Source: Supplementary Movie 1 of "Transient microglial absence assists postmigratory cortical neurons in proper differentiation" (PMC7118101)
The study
The authors examine where microglia, the resident macrophages of the brain, are positioned in the developing mouse cerebral wall, what controls this, and whether it matters for young neurons in the cortical plate (CP), the outer zone where neurons gather after migrating.

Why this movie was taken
It is part of the basic description of microglial behaviour in cultured slices. A coronal forebrain slice (cut at 350 µm) with its meninges left intact was prepared from an embryonic day 14 CX3CR1-GFP mouse, embedded in collagen gel and imaged live. Green is CX3CR1-GFP, which marks both microglia and perivascular macrophages; it is overlaid on a grey image of the tissue. Single panel. White broken lines mark the meninges, at the top; the cortex lies below. Yellow arrowheads mark the somata of microglia that were in the CP at the start. One image every 5 min for 8 h; the printed clock reads hours:minutes. Scale bar 50 µm.

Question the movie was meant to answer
Do microglia that start in the CP move over 8 h, and if so, in which direction?

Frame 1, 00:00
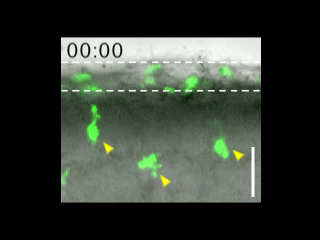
At embryonic day 14 the cortical wall is still being built: neurons born near the ventricle migrate outward and settle in the CP, just beneath the meninges. Microglia, which come from yolk-sac progenitors, share this tissue. Other work shows that they crawl through it, survey it with motile processes and engulf debris and cells. Keeping the meninges attached matters because they are a source of secreted cues such as CXCL12, known to guide several migrating cell types, so a CP microglial cell could plausibly be drawn outward, pushed inward or held in place.

Three GFP-positive microglia now sit in the CP, their somata roughly 40, 60 and 75 µm below the meninges and well separated from one another. They are compact with few processes, as is typical of immature microglia. The cell nearest the meninges extends a thick, knobby process outward to within about 15 µm of them, and another has a faint outward extension, whereas the deepest is irregular, with a short process pointing inward. Orientation is therefore mixed, and one frame cannot tell migration from probing. The GFP-positive cells within the meninges are probably macrophages of that layer; the reporter alone cannot separate them from microglia, so position must.

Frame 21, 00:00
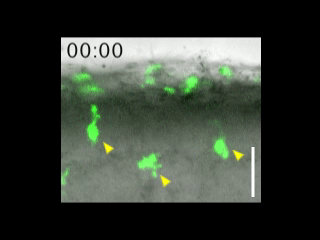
The microglia have not moved or changed shape, because the clock still reads 00:00 and this is the same moment with the meningeal outline removed. It therefore says nothing yet about motility, and the three CP cells keep their starting positions and mixed process orientations as the baseline.

Without the outline, the inner edge of the meninges is easier to read. Several GFP-positive cells lie right at this border, including a rounded one with a short, bright extension pointing toward the cortex and two flatter ones lying along the surface. They are probably meningeal or perivascular macrophages, but at the pial boundary position alone is a weak guide to identity. A cell here could also be a microglial cell just beneath the pia, so any later crossing of this border would have to be followed frame by frame.

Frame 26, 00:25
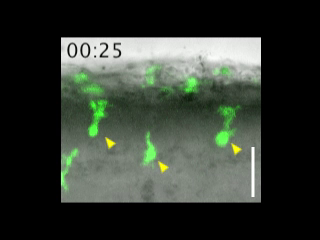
The three CP microglia have polarized toward the meninges, and two have begun to move that way, so the mixed orientation at the start was transient. The deepest cell shows the sequence best: it puts out a thin outward process, a thick lobe fills in on that side, and by 00:25 its body has been drawn up behind a slender leading process while its inner projections shrink. Its soma advances roughly 7 µm and that of the cell with the faint extension roughly 11 µm, while the meninges stay in place, ruling out tissue drift.

The cell nearest the meninges barely shifts its soma. Instead, its body narrows as its outward process thickens and branches at the tip, probably as cytoplasm flows forward before the nucleus follows. Actin-driven protrusion followed by myosin-driven pulling of the soma would fit this, but neither is labelled. The shared direction suggests an outward cue, perhaps meningeal CXCL12, though guidance by radial fibres is also possible.

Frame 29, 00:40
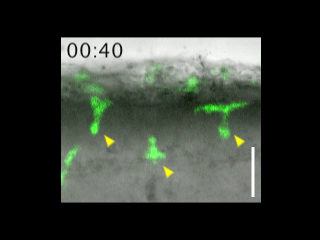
The microglial cell that began with only a faint outward extension has turned from advancing toward the meninges to spreading beneath them. Its leading process splits into two arms parallel to the brain surface, widening from about 20 to over 50 µm, mostly within the first 5 minutes. The soma shrinks and dims as the arms fill, suggesting that cytoplasm flows forward, and is drawn outward about 6 µm. The T shape weakens the idea that radial fibres alone guide this cell. The arms are probably following horizontal fibres of the marginal zone, the layer just beneath the pia, or a physical boundary there, although neither is labelled.

The cell nearest the meninges also forks and broadens its tip, but its soma creeps only about 2 µm. The deepest cell pauses: it rounds up, shortens its leading process and puts out a sideways protrusion with almost no net outward advance. Outward polarity is therefore still revisable, and migration here is stop-and-go.

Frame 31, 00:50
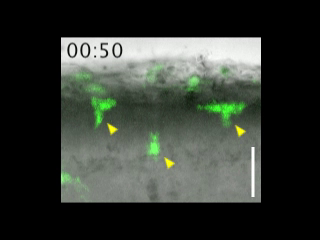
The two outer microglia now haul their bodies up behind the processes they had already spread beneath the meninges, the retraction half of a saltatory step. In the T-shaped cell, the soma inches outward while its stalk is very thin, then in the last 5 minutes the rear jumps about 10 µm and the rounded body merges into the stalk and crossbar. The crossbar thickens without lengthening, so existing arms are receiving cell contents. Rear myosin contraction probably squeezes the soma forward, with the arms as anchors. The cell nearest the meninges brings its rear up about 7 µm and its bulk fills the sideways arm, confirming that its soma lagged rather than stalled.

The deepest cell withdraws its sideways protrusion, then advances about 4 µm outward, so its pause was temporary. An unmarked, deeper GFP-positive cell instead loses its outward process and shows one pointing inward, though it is partly out of view. Any outward cue therefore does not dictate every cell's polarity, perhaps because it weakens with depth.

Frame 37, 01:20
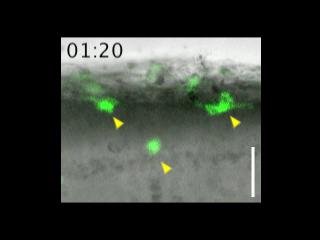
The two outer microglia finish pulling in their rears and settle beneath the meninges. The cell that began nearest them withdraws its stalk, mostly by 01:00, and gathers into a compact body, its rear edge about 14 µm farther outward. In the formerly T-shaped cell, the inward stalk slants and shifts sideways before disappearing by 01:10, either a swinging tail or a lost process replaced by another. Its body then stays at about the same depth until, in the last 5 minutes, it pushes a thick lobe roughly 10 µm outward to near the meningeal border. Arrival has therefore not ended probing, but neither soma has crossed.

The deepest microglial cell loses its outward process, briefly broadens sideways at 01:10, then rounds up with almost no net advance. It has probably lost polarity temporarily, perhaps between searches for a cue or foothold. The unmarked deeper cell shortens its inward process and leaves view without clear inward travel, so its earlier inward polarity did not establish a migration direction.

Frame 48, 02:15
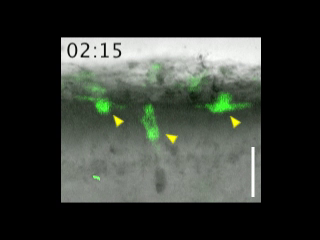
The deepest microglial cell has regained outward polarity and completes a saltatory step, supporting the idea that its rounding was a pause between searches. By 01:30 it sends out a process about 20 µm long, then withdraws it and is compact again by 01:40. By 01:50 it extends a second one, angled to the other side, while its soma stays put. Only then does the body flow into this process, moving about 14 µm outward by 02:05 and leaving a faint tail. The soma then holds its depth as the front advances another 10 µm or so, level with the outer cells. Trying two paths suggests that it tests footholds, perhaps different fibres, under a shared outward bias; rear contraction probably follows only when a process anchors.

The two outer microglia stay beneath the meninges, extending and withdrawing arms along the surface. The formerly T-shaped cell keeps its outward lobe but does not cross, so they are still probing without further outward travel.

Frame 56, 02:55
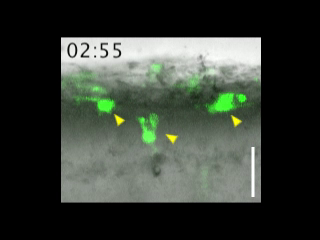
The deepest microglial cell loses the ground its leading edge had gained and returns to searching, so its foothold level with the outer cells was only temporary. Its front withdraws about 9 µm by 02:25, while the soma slips inward only about 2 µm. The broad process then bends, hollows and resolves into two outward arms by 02:55, probably testing competing adhesion sites. Outward polarity thus persists without outward travel. Behind it, a dark, GFP-negative body about 100 µm below the meninges at the start of this interval moves some 20 µm outward and bends, probably another cell on a similar radial path.

The cell that began nearest the meninges briefly puts out an inward-slanting protrusion around 02:35, then rounds up again. The formerly T-shaped cell draws its contents into its outward lobe as its surface-parallel arms shrink, most clearly by 02:40, but advances no closer to the meninges.

A small, round GFP-positive body appears at the meningeal level at 02:30, is out of view at 02:40–02:45, and lies beside this cell at 02:55 after a late inward shift of about 12 µm, if it is the same body. It may be a motile macrophage or a loose cell or fragment; contact or engulfment is unproven. The marked and meningeal cells brighten together, suggesting an imaging change rather than reporter induction.

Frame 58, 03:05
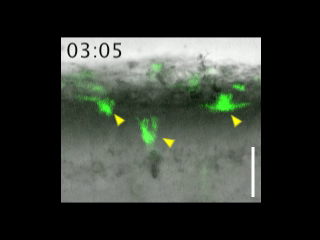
The formerly T-shaped microglia probes sideways beneath the meninges without settling on a new shape. Its two thin, surface-parallel arms briefly reach farther at 03:00, then span about 46 µm at 03:05, no more than at 02:55. Its outward lobe looks slimmer without advancing, but every GFP-positive cell dims back at the same time, so a flow of cytoplasm from lobe to arms cannot be claimed. Arms that keep testing this depth still fit a layer that offers footholds.

Its small GFP-positive neighbour is not engulfed: it moves about 13 µm outward by 03:00, then holds its depth and flattens along the surface by 03:05. This free movement and reshaping favour a motile cell, perhaps a meningeal macrophage, over a fragment, though passive displacement is still possible.

The deepest microglia keeps both outward arms but shortens them by a few micrometres as its soma tapers and barely moves. A faint inward tail reaches the dark, reshaping body, whose identity is unknown; overlap does not prove contact. The cell that began nearest the meninges again bulges obliquely inward while retaining its surface-parallel arm, so neither is committed to inward migration.

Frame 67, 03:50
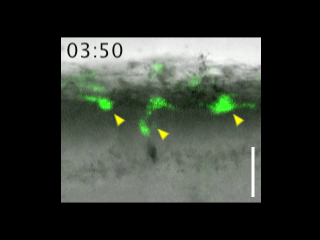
The deepest microglial cell turns its search into outward travel, again putting its front forward before its body. Its two competing arms nearly close into an arch around 03:35. A single process then emerges farther outward by 03:40 while one rival arm lingers until about 03:45, so the choice is made by extension before the loser is withdrawn. By 03:50 GFP-rich cytoplasm fills a broad front level with the outer cells, about 20 µm beyond its 03:05 edge. There it sends an arm along the surface, like the T-shaped cell earlier, which supports a favoured layer or barrier beneath the meninges. The rear, now smaller and dimmer, trails on a thin neck and has moved about 9 µm, so the step is unfinished.

The dark body shortens and shifts about 13 µm outward behind this cell, nearly all of it before the microglial soma moves. Hauling by the soma therefore does not explain it; a shortening tail could, as could crawling of its own, and attachment remains unproven.

The outer microglia still probe without crossing: one repeatedly bulges inward and rounds up, while the other shifts its arms. The small GFP-positive neighbour travels along the surface and leaves view after 03:30, strengthening the case for a motile cell.

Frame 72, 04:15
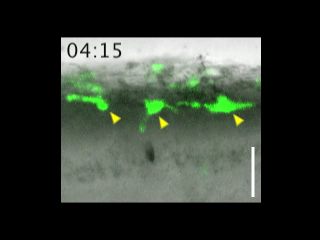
The deepest microglial cell completes the step left unfinished at 03:50, hauling its body into the layer its front had already reached. Most of the outward transfer takes place by 03:55. The body then compacts beside the outer cells by 04:10–04:15, about 25 µm beyond its previous soma position. A thin tail ending in a small GFP-positive bulb stays near the old rear, suggesting that rear contraction moved the soma before all adhesions were released. All three CP microglia have now travelled outward and collected at a similar depth, reinforcing the idea of a preferred subpial layer or barrier.

The dark body stays where it was as the soma advances, which weakens the idea that it was being towed as cargo.

The outer microglia probe along this layer rather than crossing the meningeal border. The one that began nearest it lengthens its arm, and by 04:15 a beaded strand lies between the formerly T-shaped cell and the newcomer. The strand may be a process of either cell; contact is unproven, and the general brightening at 04:15 may exaggerate its sudden appearance.

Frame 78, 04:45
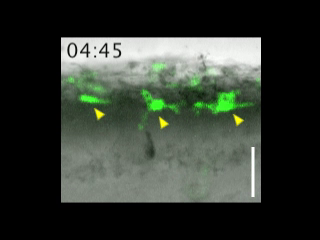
The three microglia keep remodelling in the subpial layer without crossing the meningeal border, and the cell that began nearest the meninges shows that a soma can travel along this layer. Its soma is absorbed into its surface-parallel arm by 04:30, and the brightest part of the cell ends about 12 µm farther along the surface and 5 µm farther outward by 04:45, while the arm's tip withdraws and a thin tail remains. The centre of the whole cell hardly shifts, so this looks like nucleus and cytoplasm flowing into an already anchored arm.

The former deepest cell holds its soma in place but switches protrusions every 5–10 minutes: a thick sideways arm at 04:25, withdrawn by 04:30, then an oblique outward process reaching about the meningeal border by 04:45. Its tail thins but stays attached.

The T-shaped cell broadens its outward lobe. The beaded strand is now continuous with this cell and separated from its neighbour, so it is probably this cell's arm.

The dark body keeps its position but grows a slender outward neck pointing toward the tail. It could be tethered material being stretched, or a separate cell extending its own process.

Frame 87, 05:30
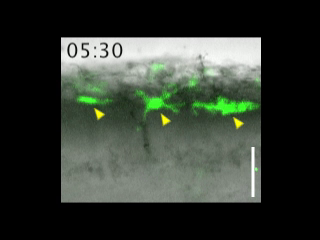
The formerly T-shaped microglia gives up most of its outward lobe and puts its contents into the layer beneath the meninges. Its lobe thins by 05:00 and has collapsed by 05:15, while its surface-parallel arms thicken and span at least 65 µm. By 05:30 a rounded swelling lies in one arm, probably cytoplasm or the nucleus moving along it, though an overlapping cell is possible. Lateral spreading again wins over outward probing, supporting a favoured layer or barrier. Its arm briefly approaches its neighbour at 05:00, but no lasting contact is visible.

The former deepest microglia keeps its soma in place, frees itself from most of its old tail by 05:10–05:20, and adds a second outward process by 05:30. The cell that began nearest the meninges barely changes.

The dark body empties into a slender, outward-extending strand by 05:30. The GFP-positive bulb fades beside the strand rather than pulling its tip, favouring a separate, GFP-negative cell over towed material, although its identity remains unknown.

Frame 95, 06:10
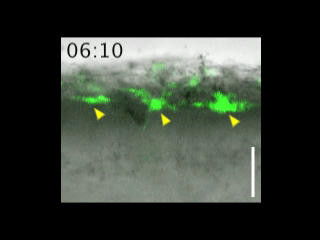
The three microglia go on redistributing their contents within the subpial layer, and no soma crosses the meningeal border. In the formerly T-shaped cell, the swelling merges with the body, its surface-parallel arms thin, and the outward lobe regrows about 6 µm and forks by 06:10. Lateral spreading was therefore not a settled choice. The former deepest cell holds its soma while one outward process elongates about 15 µm, bending along the surface. The cell that began nearest the meninges brightens now at one end, now at the other, but its centre shifts only about 3 µm, so it is not travelling.

An unmarked, faint GFP-positive cell, far deeper, sends out a process at 05:40 and its body follows, gaining about 15 µm toward the surface but more than 20 µm sideways between 05:45 and 05:55. It then fades, probably leaving focus. Process-first stepping is thus shared, but one mainly sideways move says little about outward bias at depth.

The dark strand is an object moving as a whole: its inner end jumps about 30 µm outward between 05:30 and 05:40, after the microglial tail has let go, and it then parks about 25 µm below the meninges beside the microglia. Extension followed by rapid rear retraction favours a GFP-negative migrating cell over towing. The jump is fast for a neuron: in E15.5 slices terminal translocation averaged about 4 h (PMC3904877).

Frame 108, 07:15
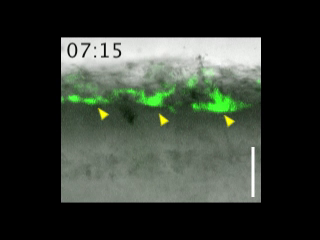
The three microglia keep probing and reshaping beneath the meninges without resuming outward travel, so reaching outward and moving the body remain separate steps. The formerly T-shaped cell shows this best: its forked outward lobe becomes a hooked process reaching about 11 µm farther out by 06:30, apparently into the meningeal edge. The process shortens by about 6 µm by 06:50, pushes across the border again around 07:05, and draws back by 07:15, all while the soma holds its depth. A process can therefore reach the border repeatedly without the body following, probably because it finds no firm anchor; a faint patch out there could be its remnant or a separate cell.

The former deepest microglia lets its second outward process shrink around 06:40 and rebuilds it by 07:00, so its soma again sits between rival protrusions and shifts only a few micrometres. The cell that began nearest the meninges compacts by 06:55, then lies beside a second GFP-rich swelling more than 16 µm away along the layer, either its own contents moving along an arm or another cell.

The dark body stays parked beneath the meninges, within about 2 µm for most of the interval, even as the faint microglial process along its edge disappears by 06:45. That process was therefore not what held it in place, and whatever drove its outward jump has stopped at nearly the depth where the microglia stopped.

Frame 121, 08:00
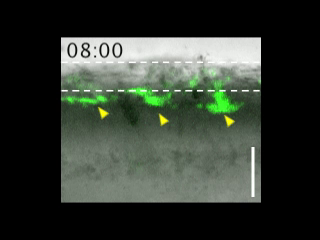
The three microglia end the 8 h in the subpial layer, still probing and with no soma across the meningeal border. The formerly T-shaped cell swings back toward outward probing in an advance-and-retreat sequence: a narrow spike crosses the border by about 10 µm around 07:25, thins by 07:30, and a thick outward column then fills while the surface-parallel arms shorten from about 55 to 45 µm, mostly after 07:50. By 08:00 faint GFP continues about 10 µm past the border, though an overlapping meningeal cell could add to it.

The former deepest cell begins to resolve its rival protrusions. The process arching over the dark body first shortens, then re-extends by 07:50 and thickens by 08:00 to touch the border, while the opposite one shrinks. The soma has not followed. The cell that began nearest the meninges compacts by 07:25–07:35, then stretches to at least 45 µm along the layer, favouring the earlier second swelling as its own contents.

All three CP microglia therefore made net outward journeys, mostly by 04:15, then remodelled with at most about 5 µm of further outward gain. This fits outward attraction plus a boundary or favoured layer, but the movie does not identify the cue.

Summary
CX3CR1-GFP microglia travel by separable steps: a process explores, GFP-rich cytoplasm fills it, and the soma follows, probably by myosin-driven rear contraction, only when the process holds. Three CP microglia began about 40, 60 and 75 µm below the meninges with mixed orientations and polarized outward by 00:25. Two quickly reached the tissue just beneath the meninges, one spreading as a T by 00:35–00:50, and both had pulled in their rears by about 01:10. The deepest went stop-and-go: it rounded up by 01:20, stepped outward by 02:05, searched with two arms until about 03:40, and brought its soma level with the others by 04:15. From then to 08:00 all three remodelled about 9–18 µm below the meninges, probably in the marginal zone, extending and withdrawing arms along the surface or toward the border. No soma crossed. Outward attraction plus a favoured layer or barrier would explain this, but neither cue nor substrate is labelled.

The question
Yes, the microglia move, and outward. Between 00:00 and 08:00 the three marked somata advance roughly 30, 65 and 45 µm toward the meninges (nearest, deepest and formerly T-shaped cell). The meninges stay in place, so drift cannot explain this. Frames 00:00, 00:50, 03:05 and 04:45 show the sequence, and 08:00 shows the endpoint. Most travel is over by 04:15, with at most about 5 µm gained afterwards; later movement is lateral or probing. The answer is clear for these three cells but partial for CP microglia generally: this is one slice and one focal plane, and unmarked deeper cells left view or focus. It does not show entry into the meninges or what attracts the cells. The paper's companion movies point to a meningeal, CXCR4-dependent cue: marked CP microglia do not approach the surface in a slice stripped of meninges or in a Cxcr4-/- slice, whereas the matched wild-type cells reach the meningeal side and flatten there. These are one or a few cells each.

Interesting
First, microglia from different depths stop at a similar level and spread along it, though processes cross the border by about 10 µm and come back. This could mean a favoured substrate or a barrier that admits processes but not somata. The pattern is well supported; its cause is a guess. Label laminin and marginal-zone fibres, then disrupt the basement membrane while keeping the meninges in place.

Second, the deepest cell tries successive or paired processes before its soma follows one, suggesting that anchorage gates translocation. I am fairly confident of the sequence, but not of the mechanism. Image actin, myosin and nuclei together, and inhibit myosin II or integrins.

Third, a dark, GFP-negative body can be followed through the movie along nearly the same radial path as that cell. It travels roughly 80 µm outward, pausing from about 03:45 to 05:25 while it extends an outward neck, then jumping about 30 µm by 05:40 and parking about 25 µm below the meninges until 08:00. It moves when the microglial soma is still and jumps after the microglial tail has let go, so a cell moving by itself is more likely than towed debris. Its identity is open: the jump looks fast for a neuron, whose terminal translocation averaged about 4 h in E15.5 slices (PMC3904877). Label neurons, vessels, GFP-negative immune cells and dying cells in 3D, then ablate the microglia to see whether its movement changes.

